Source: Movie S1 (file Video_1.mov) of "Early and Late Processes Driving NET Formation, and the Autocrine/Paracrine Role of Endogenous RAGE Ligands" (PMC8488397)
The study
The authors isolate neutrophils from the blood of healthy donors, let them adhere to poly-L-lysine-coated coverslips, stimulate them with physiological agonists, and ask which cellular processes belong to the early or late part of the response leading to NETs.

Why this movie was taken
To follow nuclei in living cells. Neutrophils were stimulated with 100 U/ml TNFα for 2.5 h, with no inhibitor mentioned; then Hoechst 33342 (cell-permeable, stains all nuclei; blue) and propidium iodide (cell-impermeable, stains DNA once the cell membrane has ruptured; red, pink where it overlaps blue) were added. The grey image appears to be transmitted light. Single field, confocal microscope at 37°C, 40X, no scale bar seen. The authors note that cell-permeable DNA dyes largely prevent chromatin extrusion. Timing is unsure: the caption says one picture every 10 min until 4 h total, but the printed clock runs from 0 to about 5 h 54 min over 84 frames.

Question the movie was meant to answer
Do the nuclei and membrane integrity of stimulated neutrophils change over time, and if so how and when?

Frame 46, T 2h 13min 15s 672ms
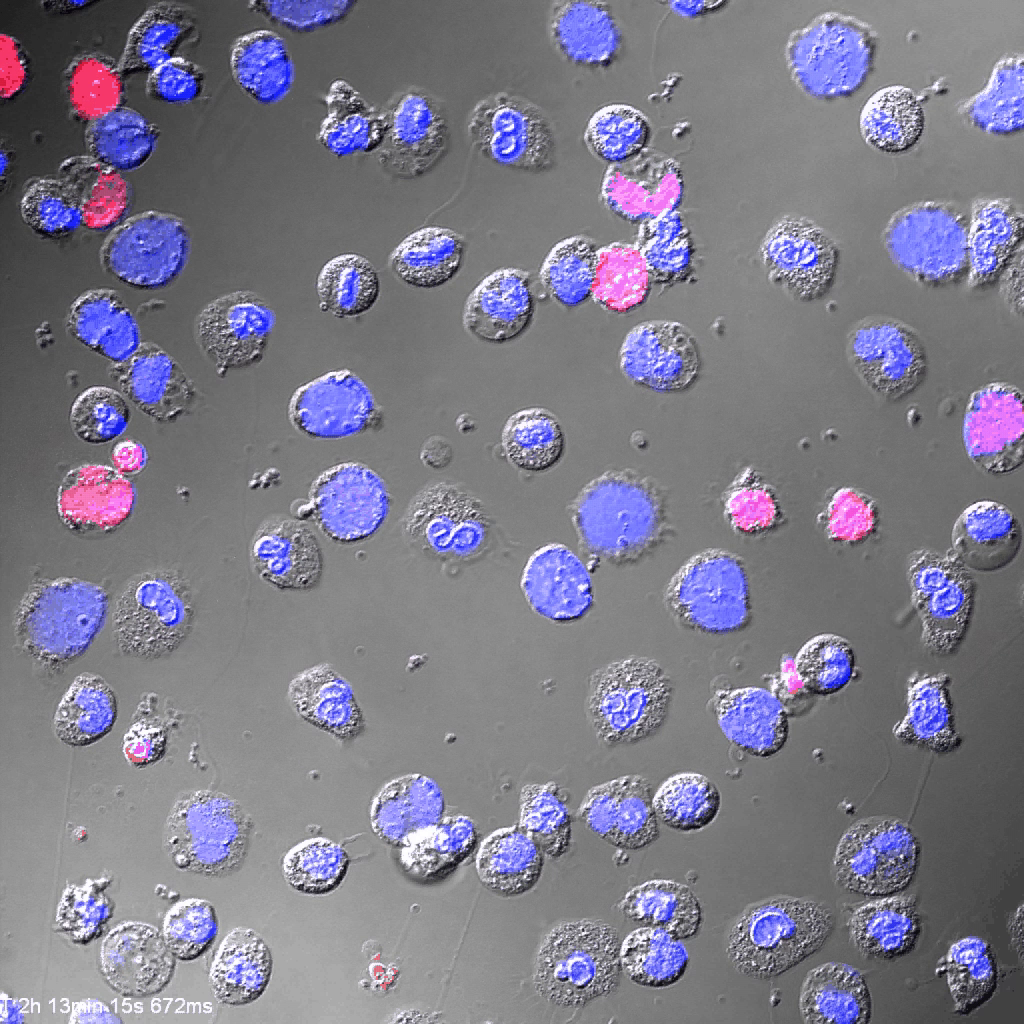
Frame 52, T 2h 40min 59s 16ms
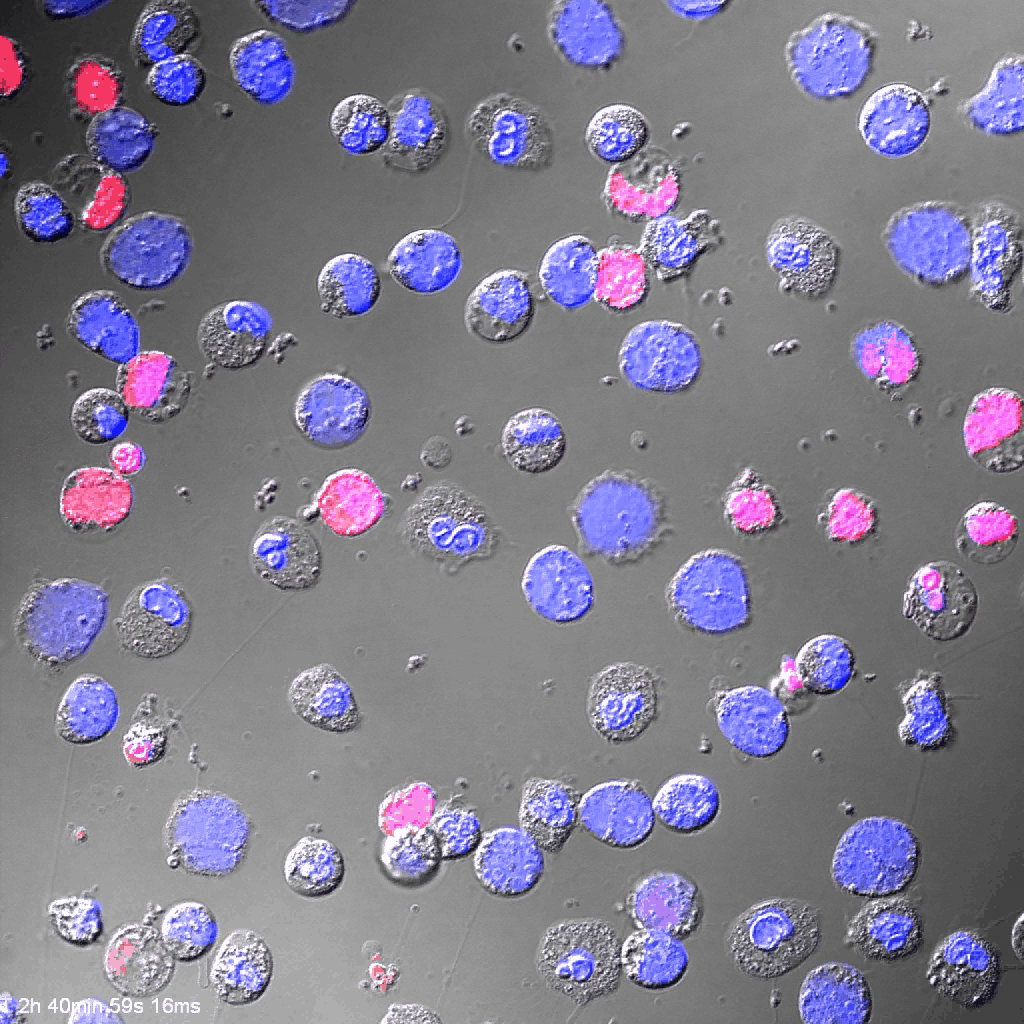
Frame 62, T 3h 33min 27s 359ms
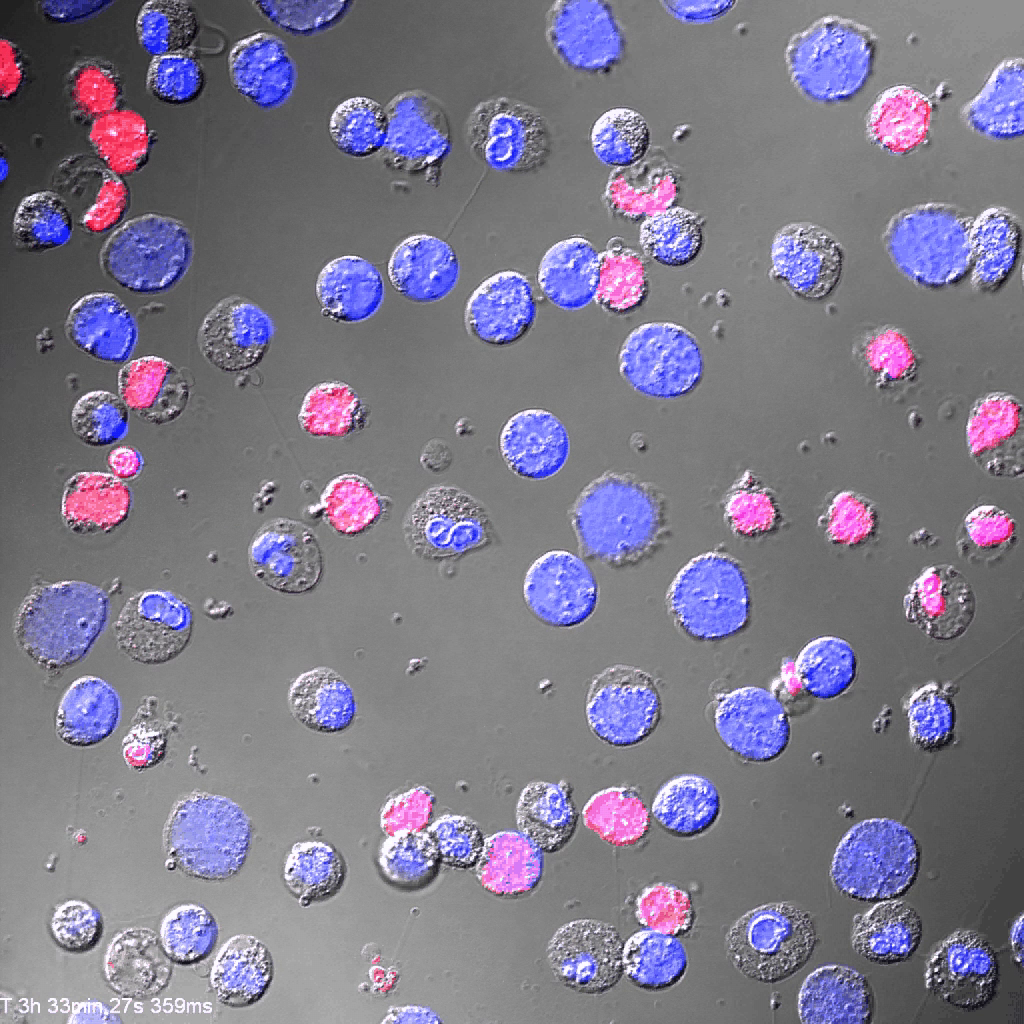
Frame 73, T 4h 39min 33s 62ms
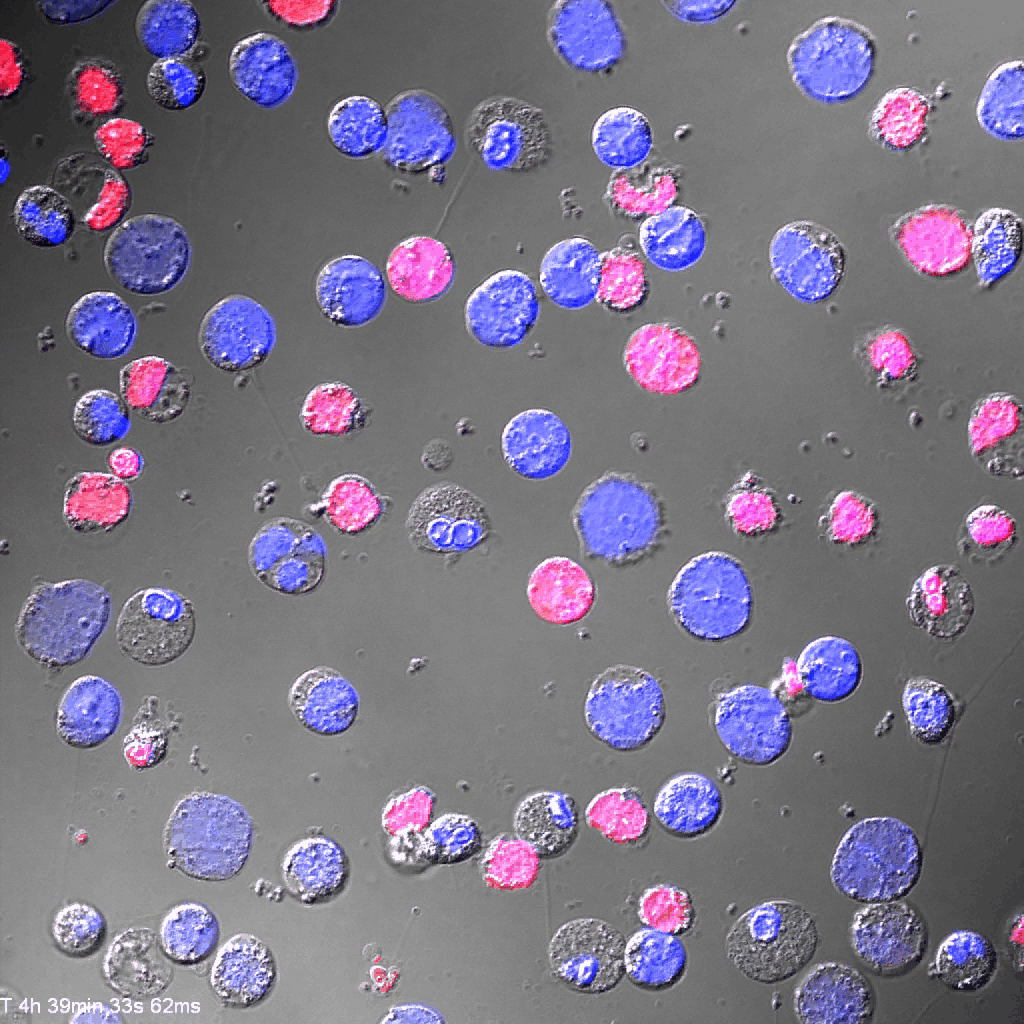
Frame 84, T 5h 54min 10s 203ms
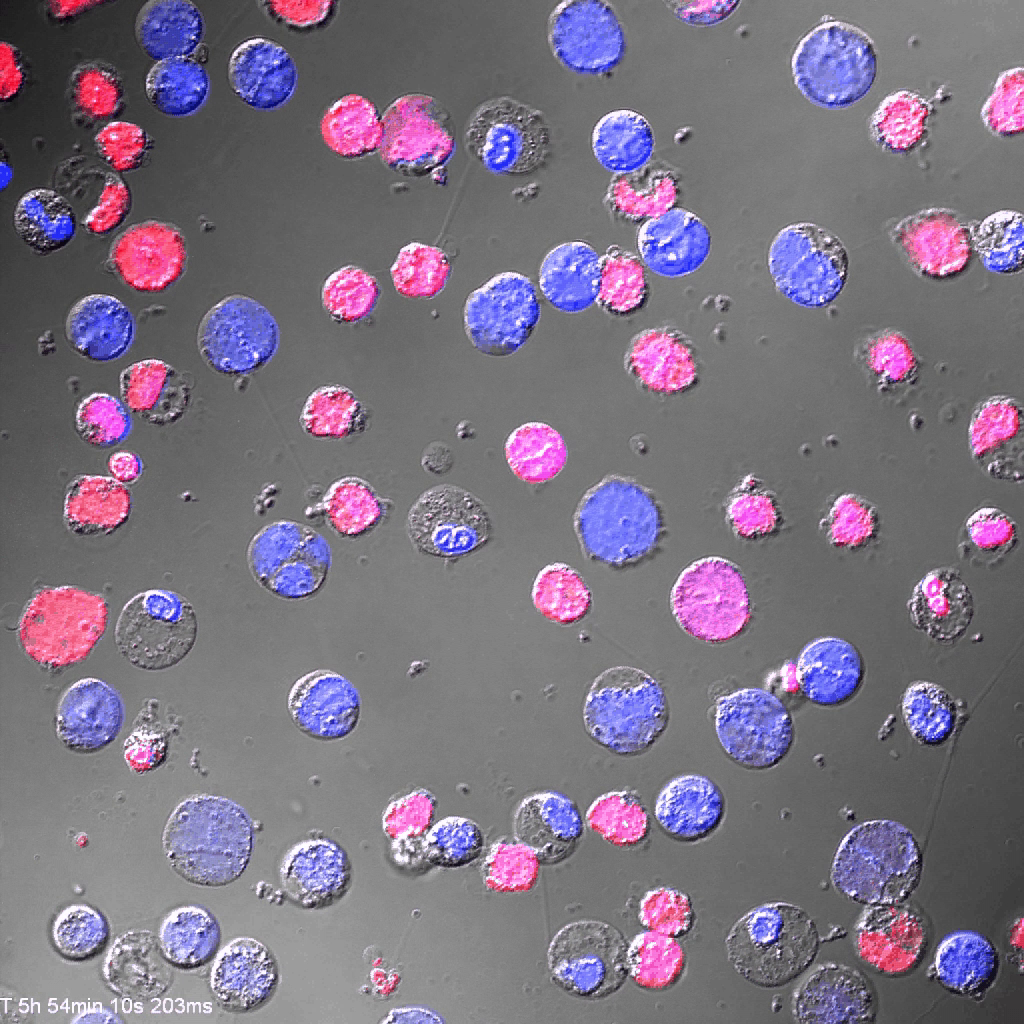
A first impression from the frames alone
Chromatin front is frozen as a sharp wedge or crescent when rupture comes before the cell is filled. Seen: three cells stain at about frames 43-50 while chromatin occupies only one side. Their chromatin then keeps a sharp straight or concave edge for over three hours, while the rest of the cell becomes clearer and vacuolated; it does not spread into that space. Sealed neighbours of similar shape go on to fill. Inference: expansion needs something lost on rupture (ions, proteases, metabolic energy or osmotic balance), or a residual envelope or cytoskeletal wall holds the edge. This differs from contraction of cells already filled.

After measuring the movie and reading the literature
Leaky neutrophils seldom finish spreading their DNA
In one movie, ten neutrophils became leaky while their DNA filled only part of the cell, and in nine of them the DNA did not go on to grow appreciably (most shrank slightly and kept their outline), whereas most still-sealed cells already growing at a similar DNA size continued; whether leaking is the cause was not tested.

Nothing in this movie tests cause: no cell was deliberately permeabilised, no envelope was labelled, every cell carries dyes, and there is no second movie. What follows is description plus in-field comparison.

A neutrophil heading for a NET normally rounds its nucleus, swells it to fill the cell, and then loses membrane integrity. The first reader saw three cells in which the membrane failed first, leaving the DNA as a crescent, half-moon or U. They are real. Searching every cell that stained, I found ten that leaked while partly filled. One of the ten grew by more than a quarter afterwards; seven ended smaller. Six of the ten keep a clear one-sided DNA mass beside open cell space. In two others the cell collapsed onto the DNA.

Two cells go against the reading. In P7, stained DNA spread through most of the cell over about 25 minutes after PI entry, although part of that area was already faintly blue. In P35 the stained area grew over the last hour. The wedge cell and the U also expanded briefly after PI first appeared, by 1.73 and 1.47 times, before shrinking. PI entry is therefore not an instant stop.

Nor is the edge frozen. It moves out, draws back by roughly 5-25 pixels, then holds. Filled cells shrink as well (median 0.67 of peak, against 0.78 in partly filled cells), so the claimed contrast with filled cells is not supported. My earlier p value is withdrawn because cells changed group.

Among sealed cells of similar DNA area that were already growing, about two thirds to five sixths continued by more than a quarter over 100 minutes. Without requiring prior growth the range was one third to all, and some sealed cells stayed partly filled to the end. Three of the ten leaky cells were hardly growing before they leaked, so they cannot show an arrest.

Sharp edges exist before rupture, match a texture change in transmitted light, and have almost no dye beyond them, though the overlay is thresholded. Ions, proteases, osmotic balance, a residual wall or dye stiffening are all untested; the paper's own data make dyes a serious candidate.

The source paper reports only swelling ending in PI entry. The nearest opened paper calls swelling unstoppable once begun; another sees DNA leak out after early permeabilisation with ionomycin and stay in necrotic cells. This is a modest, uncontrolled exception. Part-way permeabilisation with lamin B labelling, with and without dyes, would decide.

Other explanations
(1) Separate lytic death or prior stalling, rupture only a marker: about 30%. FOR: P24 lobed and P22 compact, neither growing before PI; sealed stallers; matched sealed cells in the P3, P5 and P23 sets grew only 1.03-1.13x at the median. AGAINST: P3, P5, P14, P23, P25 and P30 were growing before PI (20-min ratios 1.19-1.53).
(2) Optical section or display threshold, about 10%. FOR: single plane, thresholded overlay; P7 shows dim DNA can lie outside the bright mask. AGAINST: transmitted-light texture changes at the edge; almost no dye beyond it.
Contributors that may overlap with the main account: (3) residual envelope or cytoskeletal wall, about 30%: sharp smooth edge; but the edge recedes and sealed cells have similar edges, so rupture does not make them. (4) Dye effect, about 30%: Hoechst/DAPI suppress NETs (Fig S3) and PI load rises as the edge retreats; but Hoechst-loaded sealed cells swell. (5) Collapse of the whole cell around the DNA, seen in P25 and P30.

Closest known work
Nearest: PMC6138659 (opened, passages read). Live human neutrophils: chromatin swells to the plasma membrane, then the membrane ruptures; swelling 'cannot be stopped once it has started'. Same: swelling then rupture. Differs: here PI enters before filling and 9/10 such cells do not go on growing.
PMC5423591 (opened, passages read). Ionomycin makes membranes PI-permeable within 15 min and DNA then slowly leaks out; in necrosis/apoptosis DNA stays inside, attributed to an intact envelope. Same: PI before swelling, DNA retained after lysis. Differs: no partly spread front; its ionomycin result argues against a universal stop.
PMC7132277 (tried, could not be opened): order of NETosis events; untested lead.
PMC3694102 (abstract only): ions and polyamines change chromatin compaction in permeabilised HeLa; mechanism lead only.
Left as new: partly spread one-sided chromatin persisting for hours after PI entry in TNF-stimulated, dye-loaded neutrophils. Ten searches' worth of abstracts is a limited search.

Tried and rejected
'Frozen' edge: rejected, it advances then retreats. 'Differs from contraction of filled cells': not supported, both contract. 'No ruptured cell grows': rejected after checking every partly filled cell (P35 1.42x, P7 1.19x). 'Sealed neighbours go on to fill' as a rule: too strong, though most already-growing ones do. Contraction p value withdrawn (regrouped cells). Drift and channel offset: small. Dilute DNA beyond the half-moon edge: not seen. Fixed-territory areas replaced by watershed. Automatic fill fraction unreliable and dropped. Per-frame mean colour uninformative.

